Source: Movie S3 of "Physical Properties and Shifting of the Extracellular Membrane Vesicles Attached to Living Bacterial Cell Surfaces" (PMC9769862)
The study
The authors study how recipient cells of the Gram-negative bacterium Paracoccus denitrificans receive extracellular membrane vesicles (MVs), which can carry a hydrophobic quorum-sensing signal. They use fluorescence measurements and high-speed atomic force microscopy (AFM) of living cells.

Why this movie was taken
To follow the physical properties of single MVs on a living cell surface. Cells of a reporter strain that cannot make the signal itself were fixed to poly-L-lysine-coated mica, incubated with MVs (1.1 × 10^8 particles/mL) for 45 min, rinsed and imaged in liquid. This is a single-panel AFM phase image, not a height image and not fluorescence. Colour gives the phase shift of the cantilever: purple is low (weak adhesion to the tip), red to yellow is high (strong adhesion, taken mainly as hydrophobic interaction). The red and blue triangles mark two MVs the authors followed. Frames are 2 s apart; the printed clock runs from 0 to 60 s. By the methods, the field should be 400 × 400 nm (200 × 200 pixels); no scale bar is shown.

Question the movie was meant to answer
How do the phase shift values of individual MVs on the cell surface behave over time?

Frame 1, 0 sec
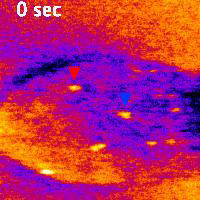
The system is the outer surface of a living *Paracoccus denitrificans* cell that has been given membrane vesicles (MVs). In Gram-negative bacteria, MVs usually form from the outer membrane or from lysed-cell fragments. They can ferry cargo that dissolves poorly in water, here a hydrophobic quorum-sensing signal. This recipient cannot make the signal, so it would depend on vesicles to deliver it. Delivery could involve docking alone, gradual transfer of signal or lipid, or fusion with the outer membrane, whose sugar-coated lipopolysaccharide face is normally hydrophilic. The experiment asks whether a docked MV keeps its own surface character or comes to resemble the host membrane.

After 45 min of exposure and a rinse, several small, strongly adhesive patches, probably attached MVs, sit on a weakly adhesive stretch of surface. Both marked MVs contrast sharply with their surroundings, consistent with a more hydrophobic surface than the nearby envelope. If the field is 400 nm, each strongly adhesive core is only about 20 nm long and 10 nm wide, perhaps just the part of the vesicle that meets the tip. Fainter spots nearby could be smaller or partly merged vesicles, or patches of the envelope itself. Broad adhesive regions flank this stretch; slope and stiffness also shift phase, so they need not be hydrophobic membrane. One frame cannot show whether any MV is changing.

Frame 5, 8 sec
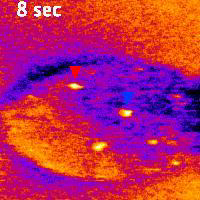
The two marked MVs stay docked and keep a surface distinct from the host envelope. Each remains strongly adhesive in nearly the same place, so neither is visibly spreading into the surrounding membrane. Their cores look slightly more adhesive at 8 s, but that is too close to frame-to-frame variation to call a trend. Such stable positions suggest firm attachment, though docking and arrested partial fusion would look alike here.

Other adhesive patches are less persistent. Of two close neighbours beyond the blue-marked MV, one holds steady while the other strengthens by 4 s, then shrinks and breaks into weak remnants by 8 s. Because its neighbour stays adhesive, a general loss of tip sensitivity is an unlikely cause. It may be a loosely held vesicle shifting or detaching, perhaps nudged by the tip, or one whose material is dispersing into the outer membrane; phase alone cannot tell. The strong patch at the edge of the lower adhesive region fades sharply by 2 s, returns as a weak spot at 4 s and is lost by 8 s as the low-adhesion margin creeps over its site. Changing tip contact at the cell's curved flank would explain that better than fusion. Another spot, in the adhesive area beyond the red-marked MV, brightens only at 4 s.

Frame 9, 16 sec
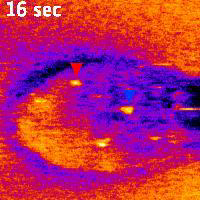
The two marked MVs remain attached and distinct from the host envelope, so neither has visibly merged with it after another 8 s. Their small displacement is shared with other patches, suggesting that the whole surface shifts slightly rather than that the vesicles crawl. Adhesion is less constant than position: the blue-marked MV peaks near 12 s, and by 16 s both marked cores are somewhat weaker. A single dip could reflect tip contact as easily as a change in vesicle surface. Contact is indeed changing: the low-adhesion margin keeps closing in on the broad adhesive zone, by roughly 15–25 nm over this interval, while the MVs keep their spacing.

The remnants beside the steady neighbour regain adhesion by 12 s, then fragment again by 16 s. This weakens my earlier idea of detachment or one-way dispersal. More likely, a loosely held vesicle or soft envelope patch moves, deforms or exposes hydrophobic material intermittently, possibly under tip force. The neighbour itself now weakens and shrinks, so it is less steady than it first seemed. An adhesive spot near the red-marked MV is clear only at 12 s and leaves faint traces at 14–16 s, too little to establish docking.

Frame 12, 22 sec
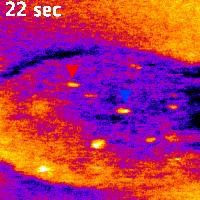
The marked MVs stay docked while the weakly and strongly adhesive zones around them rearrange. The low-adhesion margins, which have crept inward since 0 s, jump back toward the cell's flanks between 20 and 22 s, by about 30–60 nm, yet the vesicles shift less than 10 nm and keep their spacing. Wholesale membrane flow is therefore unlikely. A changed tip contact on the curved, soft cell probably contributes, which means the broad zones should not be read as fixed hydrophobic domains.

The blue-marked MV keeps a strongly adhesive core, so its 16 s dip was not the start of a steady loss. The red-marked MV is strong at 18 s, then weakens at 20 s, before the margins jump, and is no stronger at 22 s. The jump therefore did not cause its drop, though two weaker frames could still be fluctuation. The unmarked patch near the blue-marked MV becomes more adhesive over the same frames, showing that individual sites vary independently.

The spot near the red-marked MV recurs at 18 s and fades through 20–22 s at its earlier site, so it is probably an attached feature rather than a passing particle. The bright spot in the lower zone at 22 s lies where the strong patch was at 0 s, so it is probably that site back in contact rather than a new arrival.

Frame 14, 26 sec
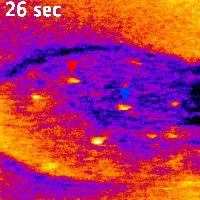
The marked MVs keep their own surface character against the weakly adhesive host envelope, with no sign yet of merging. The blue-marked MV's adhesive area broadens at 24 s and shrinks again by 26 s, a reversible change that fits a soft vesicle deforming or meeting the tip differently better than steady lipid transfer. The red-marked MV stays clearly adhesive but regains only part of its strength at 24 s and slips back by 26 s. It thus remains somewhat weaker than before 20 s, so an early loss cannot be excluded. Both MVs shift with the unmarked compact patch, which also stays strong, so the cell or stage is probably drifting.

Weaker sites are less constant. The spot near the red-marked MV strengthens at 24 s and is lost by 26 s, as expected of a loosely held particle or intermittently exposed envelope. The spot in the lower adhesive zone persists at 24 s, so it was not a one-frame event, then weakens and looks more diffuse; spreading into the membrane is possible but unproven. A compact spot returns at 26 s within the diffuse adhesive area beyond the red-marked MV, where one brightened at 4 s and again at 16–18 s; it is probably a lasting feature that meets the tip intermittently, whether or not it is a vesicle.

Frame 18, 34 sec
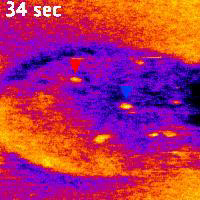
The red-marked MV briefly comes to resemble the host envelope much more closely, then regains much of its adhesive character while still attached. It is compact and adhesive at 28 s, shrinks to a weak remnant at 30 s, and recovers through 32 and 34 s at nearly the same site, without quite reaching its strength of the first 20 s. Irreversible fusion would not explain that return. The unmarked patch also dips at 30 s, so tip contact may contribute, but far less deeply; the blue-marked MV and its nearer neighbour are strong in the same frame, so a general loss of tip sensitivity is unlikely. The red-marked MV more likely deforms, rocks on its attachment or shifts which part of its surface meets the tip; reversible rearrangement of its surface lipids is also possible, but phase alone cannot separate these.

Other sites also vary independently. The spot beyond the red-marked MV gains a small companion at 28 s, but both are gone by 30 s and have not returned by 34 s; detachment, merging or lost contact are possible. The spot in the lower adhesive zone is bright again from 28 to 32 s before fading, so its weakening at 26 s was not one-way spreading into the membrane.

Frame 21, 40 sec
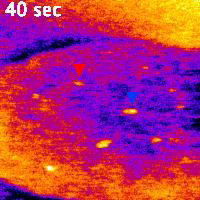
The two marked MVs diverge while both stay attached. The red-marked MV loses adhesive area and strength stepwise from 34 to 38 s and remains a small, weaker spot at 40 s, whereas the blue-marked MV dips slightly at 36 s, peaks at 38 s and stays strong. The nearby unmarked compact patch also stays strong, so lost tip sensitivity cannot explain the red-marked MV's decline. Its hydrophobic surface may be spreading, turning away or becoming masked, but its recovery after 30 s means this is not yet evidence of fusion.

Of the pair beyond the blue-marked MV, the farther member shrinks from 38 s to a weak remnant at 40 s while the nearer one persists. The spot in the lower zone returns sharply at 36 and 40 s but is diffuse at 38 s, as expected of intermittent exposure or contact. A second, streaky spot shows in the same zone at 36 s.

Between 38 and 40 s the low-adhesion bands along the cell's flanks jump apart, the lower one by about 50 nm, while the MVs shift together by about 13 nm and keep their spacing. As at 22 s, this suggests altered contact with a soft, curved cell rather than membrane flow.

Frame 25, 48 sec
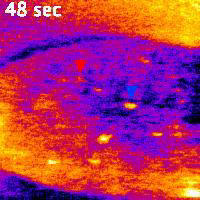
The red-marked MV continues to lose its distinct surface character, while the blue-marked MV keeps its own. The red-marked site is weak and smeared at 42–44 s, partly recovers at 46 s, and by 48 s is almost indistinguishable from the host envelope. The blue-marked MV and the unmarked compact patch remain strongly adhesive, and all drift together, so this is a local change. The red-marked MV has been below its early strength since 20 s, and each recovery, at 34 s and now at 46 s, falls shorter than the last. That makes gradual mixing of vesicle and outer-membrane material more plausible, though detachment, deformation or masking of the hydrophobic surface remain possible.

The farther neighbour beyond the blue-marked MV sharpens at 44 s, becomes a loose cluster at 46 s and separates into weak spots by 48 s, probably mobile or deformable material. Thin flashes near the blue-marked MV at 44–46 s are too brief to establish docking. The spot near the red-marked MV returns weakly at 44 and 48 s, as a lasting but intermittently touched feature would. The lower-zone spot persists throughout, so it is probably more stable than "intermittent exposure" implied, and a second spot is clear in that zone at 48 s.

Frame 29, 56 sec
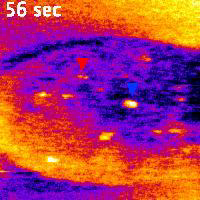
The red-marked MV stays in its depleted state but has not disappeared into the host envelope, while the blue-marked MV becomes more distinct. A small, weak remnant persists at the red-marked site from 50 s and is sharper but thin and divided at 56 s, well short of its earlier strength. Complete merging by 48 s is therefore unlikely. Partial mixing with the outer membrane still fits, as do a collapsed vesicle or a mostly masked surface.

The blue-marked MV gains adhesion from 52 s and is strongest at 56 s. At 56 s the weakly adhesive envelope also reads lower and the broad adhesive zones higher, so contrast widens across the whole cell; altered tip contact probably adds to this peak and may sharpen the red-marked remnant too. It cannot explain why one MV stays depleted beside the other.

The farther neighbour beyond the blue-marked MV is compact at 50 s, dispersed at 52 s and gathered again by 56 s, favouring deformable or mobile material over irreversible spreading. A patch beside the blue-marked MV lasts through 50–52 s, then fades; it lies where flashes appeared at 44–46 s, so it may be a lasting site. Beyond the red-marked MV, two spots emerge at 50 s and persist. One is at the site that lit at 26–28 s, so re-exposure or renewed contact is likely. The second lower-zone spot is clear again at 52–54 s.

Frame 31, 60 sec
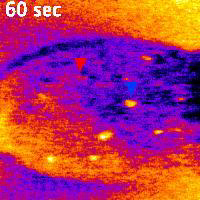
The two marked MVs end the minute in different states: the red-marked one now nearly matches the host envelope, while the blue-marked one keeps its own surface. The divided remnant at the red-marked site shrinks at 58 s and is only a faint trace by 60 s, no stronger than chance variation in the envelope. The blue-marked MV falls back from its 56 s peak, so that gain was fluctuation rather than a lasting change, but it stays compact and strongly adhesive. The unmarked compact patch strengthens, which again argues against a general loss of sensitivity.

The red-marked MV's long, uneven decline, mild from 20 s and steep from 28–30 s, fits its hydrophobic material mixing into or being covered by the outer membrane, and the blue-marked MV fits stable docking. Because the remnant returned after 48 s, this fade is not proof of fusion; detachment or collapse would look similar without height data.

Of the two spots beyond the red-marked MV, both vanish by 58 s and one returns weakly. The second lower-zone spot, faint at 56 s, recovers at 58 s and sharpens. A paired spot near the cell's flank beyond the blue-marked MV, barely visible in the first seconds, is now at its clearest, so adhesive sites on one cell can change in opposite directions.

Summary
*P. denitrificans* recipients can take up a hydrophobic quorum-sensing signal carried by MVs, and MVs added to a signal-negative strain switch on its reporter [PMC5437348]. Delivery could involve docking, gradual transfer or fusion with the outer membrane. Here, both marked MVs begin as compact, strongly adhesive sites on weakly adhesive envelope and remain so to 18 s, apart from small fluctuations. The red-marked MV is slightly weaker at 20–28 s, falls sharply at 30 s and partly recovers by 34 s. It then declines unevenly, with a smaller recovery at 46 s, nearly matches the envelope at 48 s, leaves a divided remnant at 56 s and is a faint trace at 60 s. The blue-marked MV fluctuates but stays adhesive throughout. An unmarked patch near it also remains strong, so general loss of tip sensitivity cannot explain the red-marked decline. Partial or complete mixing with the outer membrane is plausible; detachment, collapse or masking remain possible. The low-adhesion margins creep inward and jump back twice, at 20–22 and 38–40 s, by tens of nanometres while the MVs hold their spacing. This is probably changing tip contact on the curved, soft cell, so the broad zones are poor evidence of membrane composition.

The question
Individual MVs on the same cell behave differently. The red-marked MV's phase shift is high at 0–18 s, modestly lower at 20–28 s, dips at 30 s, then falls through ever weaker recoveries (34 and 46 s) to the envelope value by 60 s. Its steps down at 20 and 30 s do not coincide with the jumps in tip contact. The blue-marked MV's stays high, with reversible ups and downs (for example 12, 38 and 56 s) and no net change; part of the 56 s peak is a contrast increase across the whole frame. Compare 0, 34, 48 and 60 s. The movie clearly answers how the values behave for these two MVs, but only partly what this means: phase suggests loss of exposed hydrophobic character, yet cannot prove fusion or signal delivery. Two vesicles cannot establish how common each behaviour is.

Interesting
1. Adhesive sites keep their spacing. The blue-marked MV stays about 86 nm from the unmarked patch and 78 nm from its nearer neighbour, within 1–2 nm, if the field is 400 nm. The lower-zone spot seen at 0 s returns to the same site at 22 s and after, so it was probably out of contact in between. Firm anchoring is likely (fairly confident); in *E. coli*, lipopolysaccharide and outer-membrane proteins are themselves immobile over minutes [PMC11912417]. Tracking sites after altering lipopolysaccharide or surface proteins would test what holds them.

2. The unmarked patch alternates between a two-lobed or elongated form (0, 16, 34–38 and 54–60 s) and a compact one (10–12, 18 and 50–52 s), so it did not simply merge into one vesicle. Two touching MVs or one deformable vesicle would fit (low confidence). Simultaneous height and phase imaging, with volume measurements, could distinguish these.

3. The blue-marked MV's farther neighbour repeatedly gathers and disperses; at 60 s it is a thin streak. Other faint sites, such as those near the red-marked MV and in the lower zone, also fade and return in place. These could be loosely held vesicle material or tip-driven deformation (moderate confidence that it is reversible, low on cause). Varying tip force and comparing MV-free cells would help.

